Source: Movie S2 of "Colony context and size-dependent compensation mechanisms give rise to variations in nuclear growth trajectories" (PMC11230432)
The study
The authors film colonies of human induced pluripotent stem cells (WTC-11 line), which grow as tightly packed epithelial monolayers, and measure the size and shape of individual nuclei in 3D over time.

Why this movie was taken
It is raw baseline data, with no drug or medium change during imaging. Cells carry endogenously tagged lamin B1-mEGFP, which marks the nuclear lamina in interphase; the lamina disassembles in mitosis. Left: centre slice of transmitted-light bright-field. Right: maximum intensity projection of lamin B1-mEGFP (grey), same field. Spinning-disk confocal, 20x/0.8 NA, 42 planes, a stack every 5 min; printed clock 00:00 to 47:20 (h:min), starting three days after plating. Scale bar 50 µm. Blurry dark spots in bright-field are attributed to dust on the plate lid. The caption and file order say this is the "Small" of three colonies (starting area about 31,500 µm²), but judged by the scale bar the first frame looks nearer the "Medium" one (about 63,000 µm²), so the colony label is unsure.

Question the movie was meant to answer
How do the colony and its nuclei change, if at all, over about two days?

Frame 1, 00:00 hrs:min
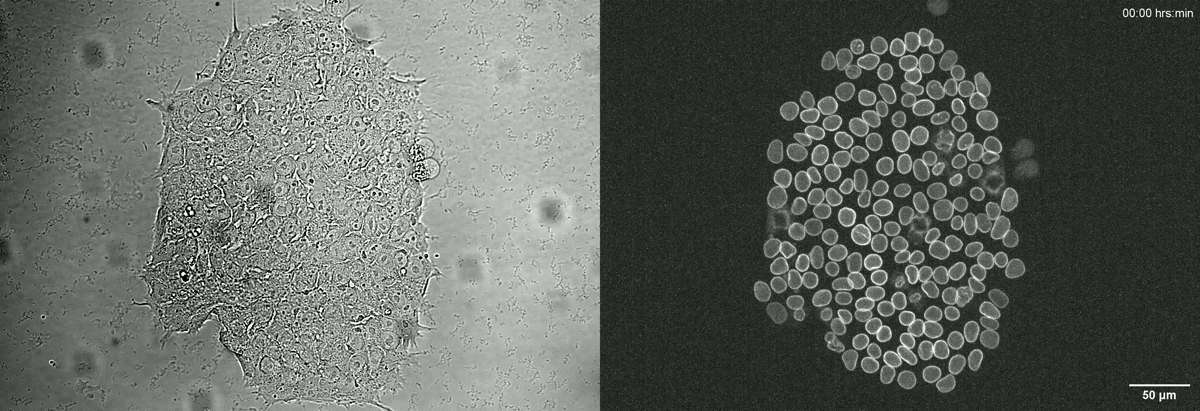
These human stem cells form one cohesive epithelial sheet, joined to their neighbours and anchored to the matrix below. Each nucleus is lined by a lamin B1 meshwork that supports the envelope. In a normal cycle the nucleus grows through interphase, the lamina comes apart so the spindle can separate the chromosomes, and two small nuclei reassemble and grow again. With nothing added, the movie asks how this cycle and nuclear size and shape play out as the colony expands and crowds.

The colony is already proliferating, with cells at different stages. Most of its roughly 180 nuclei are in interphase, with smooth, closed lamin rims, and their range of sizes probably reflects mixed cycle stages as well as differences in shape. A few cells show lamin B1 as a diffuse haze around a dark centre, as expected when the lamina has dispersed and condensed chromosomes exclude it. Near the middle, two small crumpled nuclei are probably daughters rebuilding their envelopes, while a larger wrinkled one may be entering mitosis. Some margin nuclei have dimmer rims, probably because they are flatter and their side walls add less signal to the projection. Spiky protrusions or retraction fibres tether the border, and rounded, blebbed cells on one flank may be dying or detaching.

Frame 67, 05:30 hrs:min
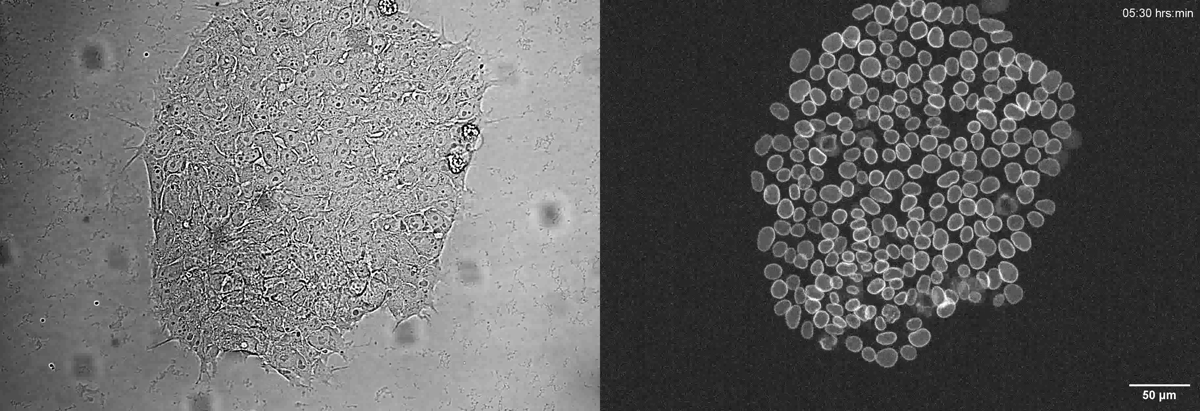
The colony is reshaping as a cohesive sheet while a burst of divisions passes through it. The flank carrying the rounded cells advances outward, by up to about 70 µm at its upper part, and the upper end spreads to the limit of the field, while the lower end pulls in, mostly after about 03:40, leaving a notch. Crawling by edge cells probably drives the advance. The retreat probably reflects lost adhesion plus actomyosin contraction passed through cell junctions, since nuclei just inside the retreating border crowd and overlap while those on the advancing side stay large and well spaced.

Diffuse lamin B1 hazes, several of them together near 04:00, are each gone within about an hour, as expected for mitoses, and the colony gains nuclei faster after 04:00 than before. The crowded nuclei are therefore small for two reasons: in the companion height and volume movies of this colony, those at the lower end have lost about a third of their median volume since 03:40, as after division, and they also stand taller than average, as under squeezing.

The blebbed, rounded cells ride outward with the margin, so they remain attached, though they are probably dying.

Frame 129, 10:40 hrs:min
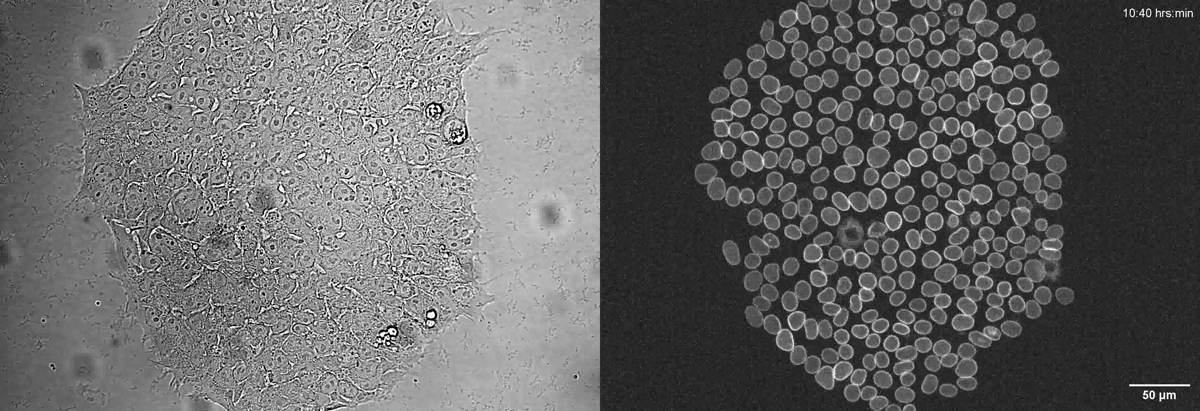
The colony has reversed its earlier retreat and become a more evenly spread sheet. The lower end re-extends beyond the field, filling the notch, and the flank opposite the blebbed cells advances about 50 µm at its upper part. The flank that led before keeps advancing until about 07:15, then its upper part pulls back by roughly 30 µm. Edge cells are probably alternating between protrusion and contraction, so the pull on the sheet shifts direction.

Inside the lower end, crowded, overlapping nuclei separate and look rounder by about 09:50. In the companion movies of this colony their height falls while their median volume rises, so released squeezing and growth of newborn nuclei both contribute.

Diffuse lamin B1 still comes and goes at scattered sites. At 10:40 one interior cell shows a haze around a dark centre, as expected in mitosis. Near the lower margin, bright lamin specks at 08:05 precede rounded, refractile bodies from about 08:55, probably cells dying by apoptosis, yet the surrounding sheet stays intact.

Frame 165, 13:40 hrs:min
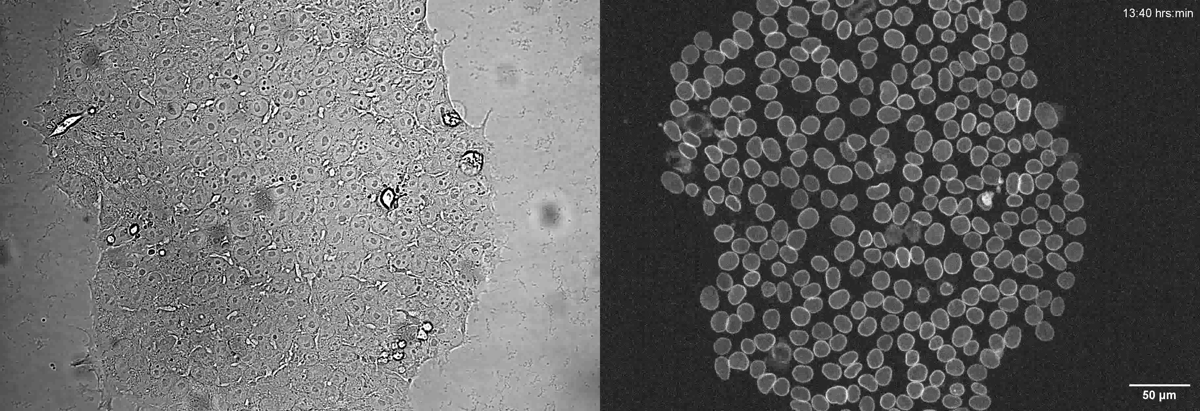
The colony is shifting its margins again while dividing and shedding scattered dying cells. The flank opposite the blebbed cells moves out roughly 30–40 µm, its upper part mostly after 12:10, as the upper border on the blebbed cells' side pulls inward and the border below it advances. Edge cells probably crawl forward in some places and contract in others, with their junctions passing the pull through the sheet. The two blebbed cells separate along the margin but remain attached.

Lamin B1 hazes come and go at new sites. The 10:40 haze has given way by 11:10 to small, crumpled nuclei nearby, probably daughters rebuilding their lamina.

Some cells are probably dying by apoptosis inside the sheet. One interior nucleus is bright and creased from about 11:05 but, unlike a cell entering mitosis, keeps its outline for some 90 minutes; it then collapses into compact clumps by 12:40 and sheds fragments by 12:55. A refractile body sits there by 13:10, suggesting nuclear collapse before extrusion. Lamin fragments and refractile bodies also appear together on the advancing flank, at 11:10 and 12:40. Neighbours stay closely packed around these sites, with no lasting gap.

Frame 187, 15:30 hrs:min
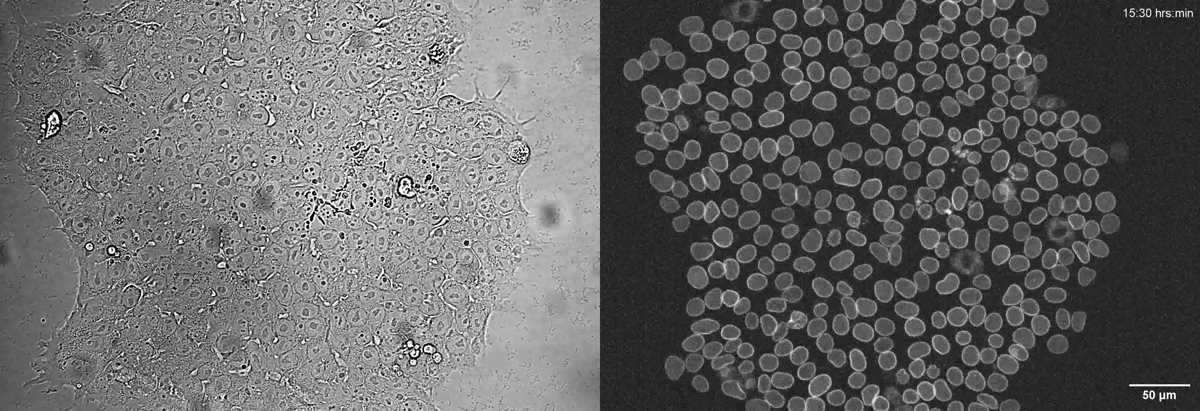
The colony is spreading on both flanks while a cluster of interior cells breaks up without opening the sheet. The advancing flank opposite the blebbed cells gains roughly another 30 µm at its upper part. On the other side, a bulge carries one blebbed cell outward as the other moves up the border, widening their gap from about 40 to 100 µm. A notch with fine fibres forms between them, probably where local contraction opposes crawling.

New lamin B1 fragments appear at 14:35 about 60 µm from the earlier bright nucleus, then at a second site roughly 40 µm from the first by 14:55, and dark granules accumulate in the same region by 15:10. Two such sites, each beginning with its own bright fragments, make it likely that more than one cell is dying by apoptosis, though one cell's debris could also spread. The earlier bright nucleus becomes dimmer and more diffuse, as expected if its lamina is degrading. Neighbours may be engulfing fragments, but this is not resolved.

Division continues beside this debris: two cells at 15:30 show ring-like lamin B1 hazes around dark centres.

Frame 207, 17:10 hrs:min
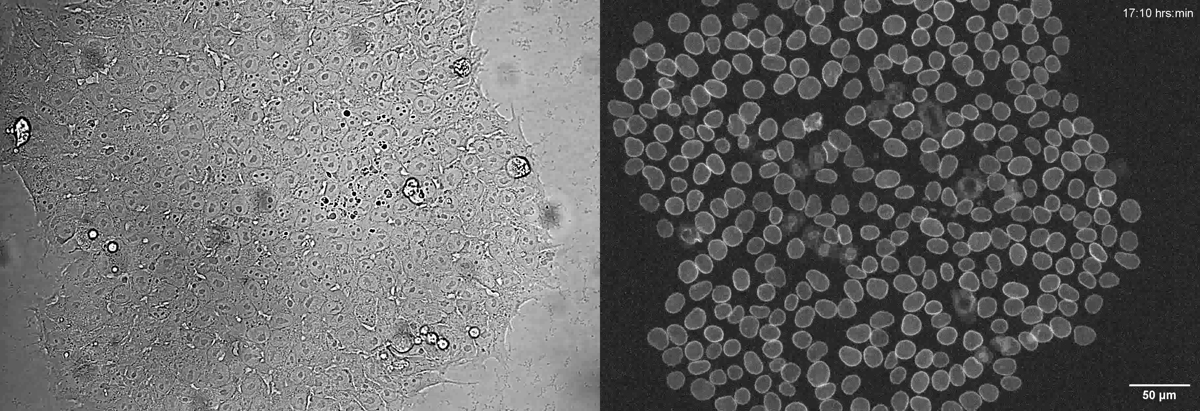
Many cells are now dividing close together in time, mostly in the interior and on the flank opposite the blebbed cells. Near that flank, one nucleus is bright and crumpled at 16:35, and a diffuse lamin B1 haze occupies its site by 16:55, consistent with a lamina that buckles and then disassembles on entering mitosis. Two similarly crumpled nuclei at 17:10 may be next. Nearby, ring-like hazes at 16:55 give way by 17:10 to a small rimmed nucleus and paired faint patches, probably daughters rebuilding their envelopes. This cluster could be chance, or related cells that remain loosely in step.

Beside the dying cells, the lamin specks have largely faded by about 16:35, while the dark granules become rounder and more scattered within an intact sheet. Neighbours are probably engulfing and degrading the debris.

Both flanks spread about 20–30 µm in places, and the notch between the blebbed cells fills in, so crawling now outweighs contraction there.

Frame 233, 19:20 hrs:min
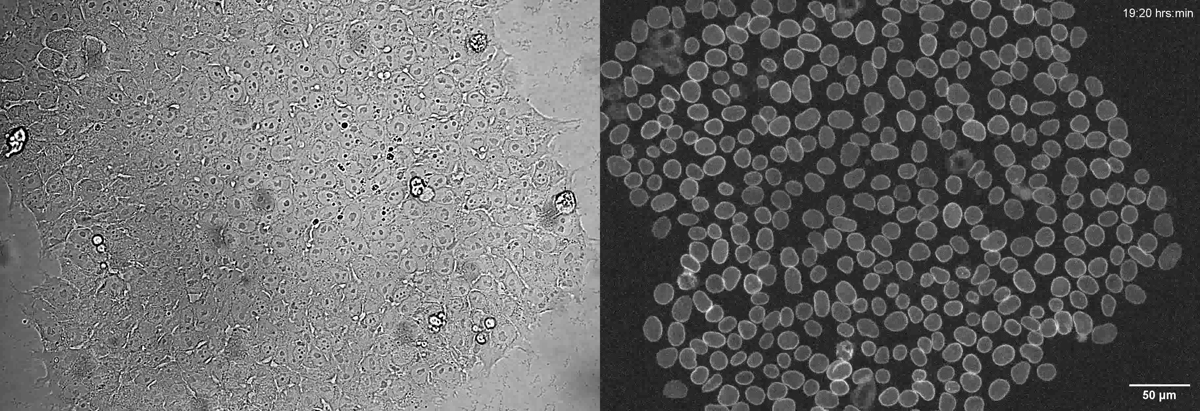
The wave of divisions is continuing and spreading, and its daughters are now rebuilding their nuclei. On the flank carrying the blebbed cells, a ring-like lamin B1 haze at 17:55 gives way by 18:15 to two small, rimmed nuclei. Two more hazes there at 18:35, one beside the margin, are replaced by small nuclei at 19:00 that look rounder by 19:20. Lamina reassembly therefore takes under about half an hour, probably followed by rapid early growth as nuclear import resumes. Near the top, a cell with a large haze at 19:20 also has a rounded outline in bright-field, supporting mitosis.

Not every haze is a division: one diffuse patch persists for over two hours, matching the interior refractile body, so it is probably lamin in a dying cell. The dark granules have thinned further.

Crawling still dominates on the blebbed flank, which spreads about 25–35 µm. The two blebbed cells ride it apart to about 150 µm, so most new nuclei gain room as the sheet expands.

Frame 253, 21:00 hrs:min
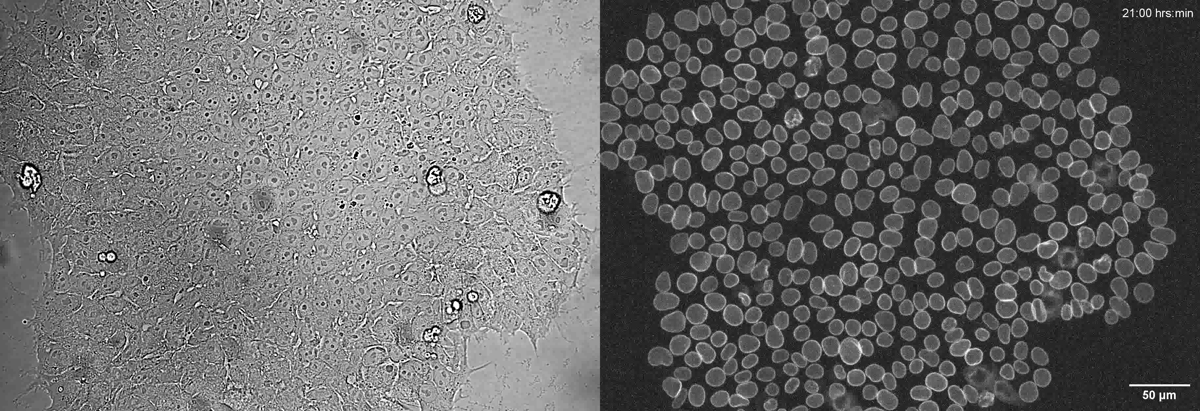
Two cells dividing at the edge of the blebbed flank locally undo the sheet's advance. Both nuclei have closed rims at 20:10. By 20:25 they are neighbouring lamin B1 hazes inside rounded, granular cells, and the lower border has pulled in around them, leaving fine fibres tethered outside. The hazes lengthen by 20:35, compact daughters and a bright rounded cell follow by 20:45, and small nuclei line a respreading border by 21:00. Because the retreat comes with the rounding, these cells probably drew in their own spread edges for mitosis, though wider contraction may add to the notch. Nuclei nearby are pressed together and overlap, so some small outlines may again reflect squeezing.

Farther inside, a ring-like haze at 19:35 gives way by 19:55 to two small nuclei, consistent with the earlier timing, and new hazes follow nearby. The diffuse patch at the refractile body dims but persists, as expected for a dying cell.

The upper blebbed flank advances only about 10 µm, while the middle of the opposite flank pulls in by about 20 µm by 20:10 and then begins to re-extend.

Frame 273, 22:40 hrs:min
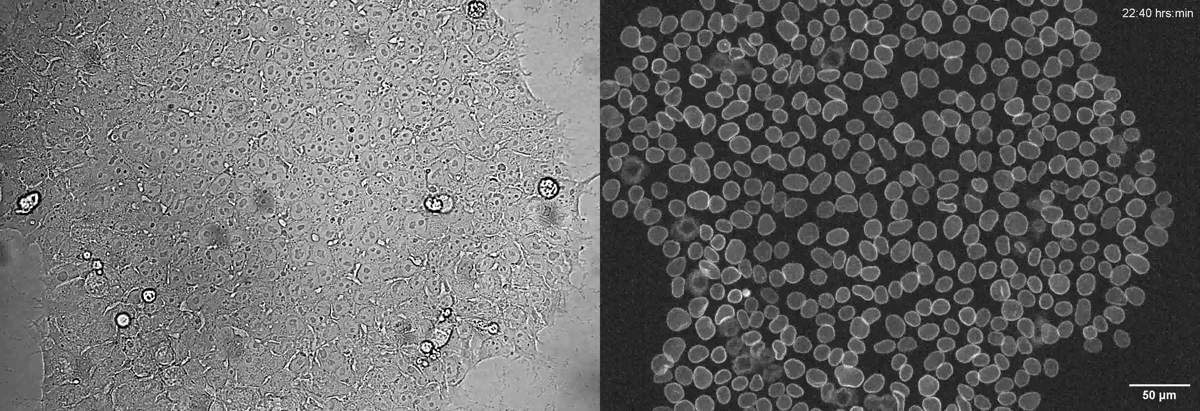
The sheet is still rich in divisions, and one cell now shows almost the whole lamina cycle in about 50 minutes. Near the interior refractile body, a nucleus brightens and crumples at 21:50, its lamin B1 becomes a ring-like haze by 22:05, paired faint patches follow at 22:25, and two small rimmed nuclei stand there by 22:40. A haze nearby gives way to two narrow nuclei within 15 minutes, so reassembly can be quicker than the half-hour limit suggested earlier. Hazes now also dot the opposite flank.

The lower border of the blebbed flank relaxes outward by roughly 20–25 µm and the notch opens into a shallower edge. Small nuclei there separate and round up, as expected from released squeezing and probably early post-mitotic growth. The middle of the opposite flank also re-extends.

On that opposite flank, refractile spheres appear by 22:25, one coinciding with a compact, very bright lamin speck, probably a collapsed apoptotic nucleus, yet the sheet stays closed.

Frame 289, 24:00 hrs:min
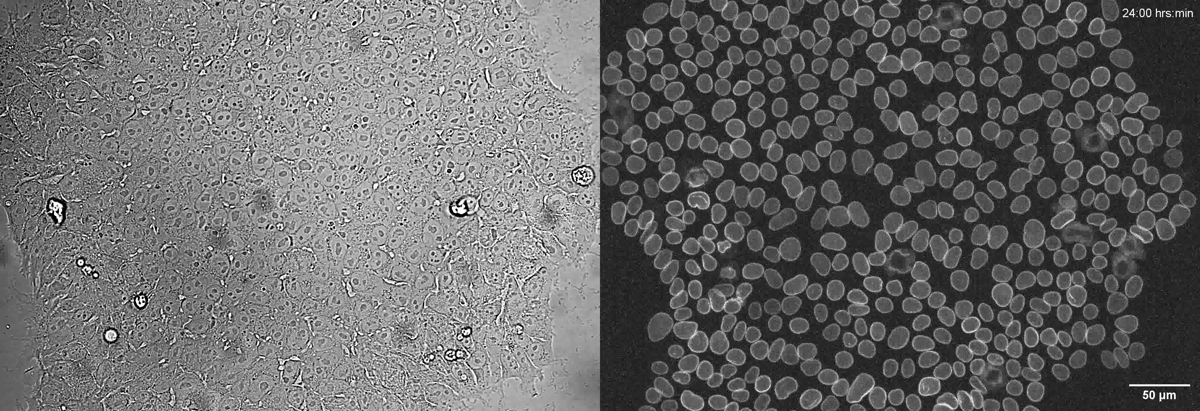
The sheet is shifting bodily toward the blebbed flank while divisions continue on both sides. That flank's blebbed cell rides outward about 30 µm, and the lower border flattens as cells fill the bay there. The interior refractile body follows by about 20 µm, as does one near the opposite margin, but debris lower on the opposite flank drifts the other way. This probably reflects edge traction passed through junctions, stretching the sheet between its flanks.

On the opposite flank, a folded nucleus at 23:20 becomes a ring-like lamin B1 haze by 23:35 and two small crumpled nuclei by 24:00, again about 40 minutes. Beside the lower margin, a haze coincides at 23:20 with rounded outlines in bright-field that have gone by 23:35, supporting mitotic rounding and respreading.

The compact apoptotic lamin speck spreads into dimmer fragments, probably as its lamina degrades, still at the same refractile sphere among closely packed neighbours.

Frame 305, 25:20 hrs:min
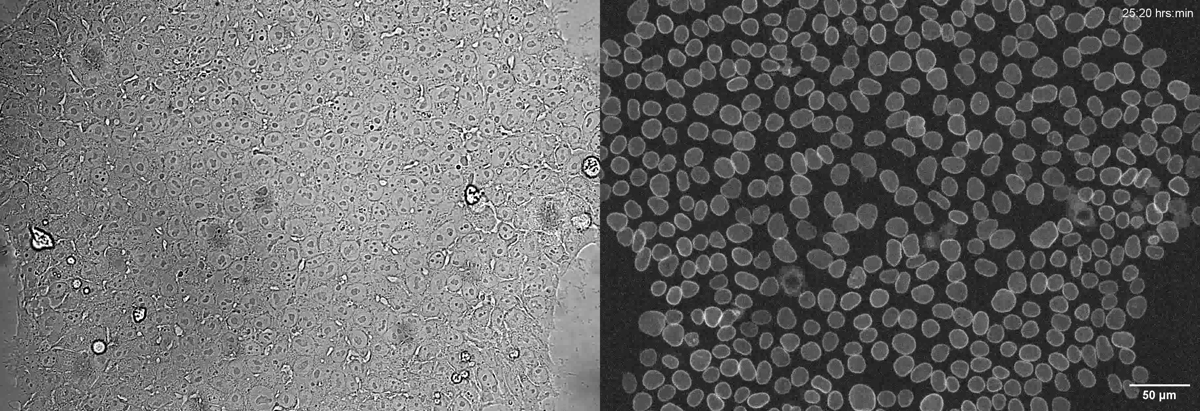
The sheet now spreads outward on both sides, replacing the one-way shift seen earlier. The upper and lower parts of the blebbed flank gain about 30–50 µm, while debris near the opposite margin drifts outward by about 25 µm, as expected if edge cells on both sides crawl and stretch the sheet between them. On the opposite flank, crowded, overlapping nuclei become rounder and better spaced, probably through this relief plus post-mitotic growth.

Divisions concentrate on the blebbed flank. One ring-like lamin B1 haze at 24:55 splits into paired faint patches by 25:05 and becomes small rimmed nuclei by 25:20. At 25:05 three more hazes cluster near the margin; by 25:20 small, faint nuclei appear there, probably daughters rebuilding their lamina. A remaining haze at the margin matches a rounded outline in bright-field, supporting mitosis.

The diffuse patch beside the interior refractile body persists, as expected for a dying cell, although a new ring-like haze beside it at 25:20 is probably a dividing neighbour.

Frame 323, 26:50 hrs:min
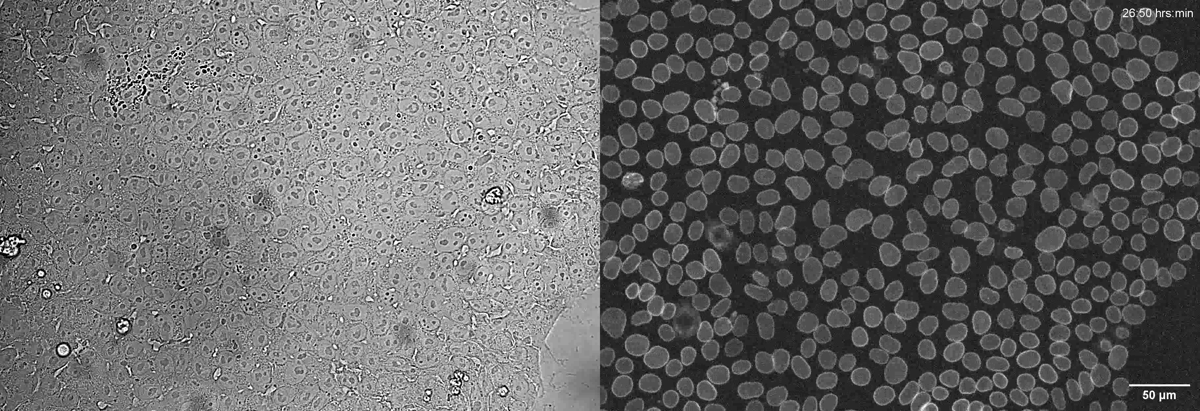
The sheet keeps stretching between its flanks while divisions now stand out on the flank opposite the blebbed cells. There, one ring-like lamin B1 haze at 25:20 splits into paired patches by 25:35 and small nuclei by 25:50, which then look rounder. A neighbour crumples at 26:20, is a haze by 26:35 and gives way to small, irregular nuclei by 26:50. A closed nucleus nearby becomes a haze only after 26:20, and another is suddenly bright and folded at 26:50, probably entering mitosis.

Debris near that margin moves outward about 25–30 µm and the interior refractile body about 20 µm the opposite way, while the blebbed flank fills part of its bay, supporting traction from both edges.

In the upper interior, dark granules spread to a patch roughly 70 µm wide alongside multiplying lamin fragments. This resembles the break-up near 15:10: one or more cells are probably dying apoptotically and neighbours may be taking up the debris, with no gap opening.

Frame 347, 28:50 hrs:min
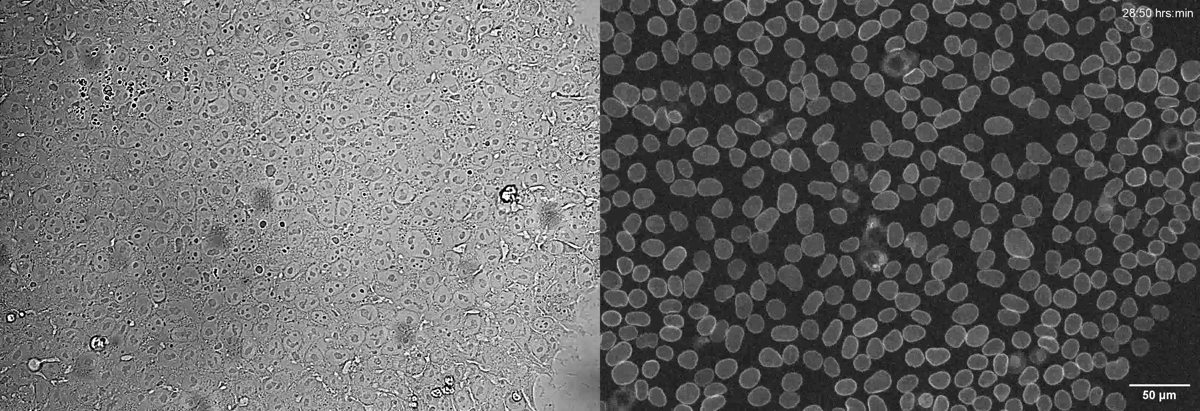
Divisions continue on the flank opposite the blebbed cells and reach the colony's middle, where several ring-like lamin B1 hazes appear between 27:10 and 27:30 and most are gone by 27:50. The bright, folded nucleus at 26:50 was indeed entering mitosis: it is a haze by 27:10 and gives way to small, crumpled nuclei by 27:30. Another haze at 27:50 becomes two small, irregular nuclei within 20 minutes, and these look larger and smoother by 28:50, probably as resumed nuclear import expands them.

In the upper interior, lamin fragments fade and the dark granules disperse without opening a gap, consistent with neighbours taking up and degrading debris. Nearer the middle, a ring-like haze at 28:20 lengthens by 28:35 and becomes two bright lamin patches, each within a fading haze, by 28:50. The cell has probably just divided and its daughters are gathering lamin back onto their chromosomes; the small dark body beside them was already there at 28:20.

Debris on the opposite flank drifts outward about 25 µm and the blebbed flank's bay narrows, but nuclei crowd at its upper border, probably from local contraction.

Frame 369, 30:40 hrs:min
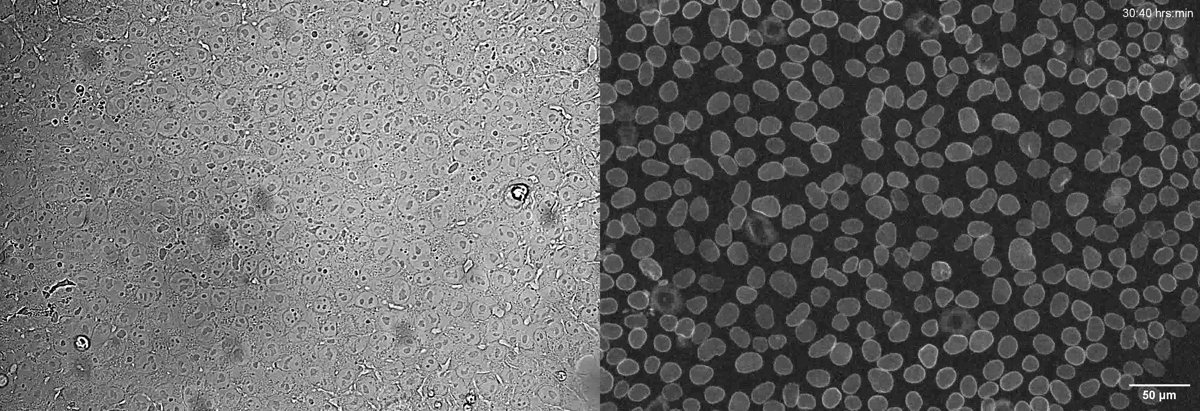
The sheet is again spreading on both flanks while many cells enter and leave mitosis. On the blebbed flank, cells nearly fill the lower bay. On the opposite side, debris drifts outward by about 13–25 µm, as expected if both edges keep pulling.

One interior nucleus shows how its lamina fails: smooth at 29:45, sharply creased at 30:05, crumpled at 30:20, then a ring-like lamin B1 haze by 30:40. The crease probably marks early mitotic weakening or microtubule pulling on the envelope. More hazes gather at the blebbed flank's upper border, where small, crumpled nuclei stand by 30:40, probably new daughters.

Near the middle, the two daughters that were bright patches at 28:50 are small, rough nuclei by 29:10 and smooth, rounder ones by about 29:45, so the rebuilt lamina evens out within an hour.

On the opposite flank, bright lamin B1 fragments at 30:15 precede dark granules by 30:30 and a branched cleft roughly 25 µm long by 30:40, next to a dividing cell's haze. A cell is probably dying there, and the cleft may form where its neighbours are pulled apart before they seal the space.

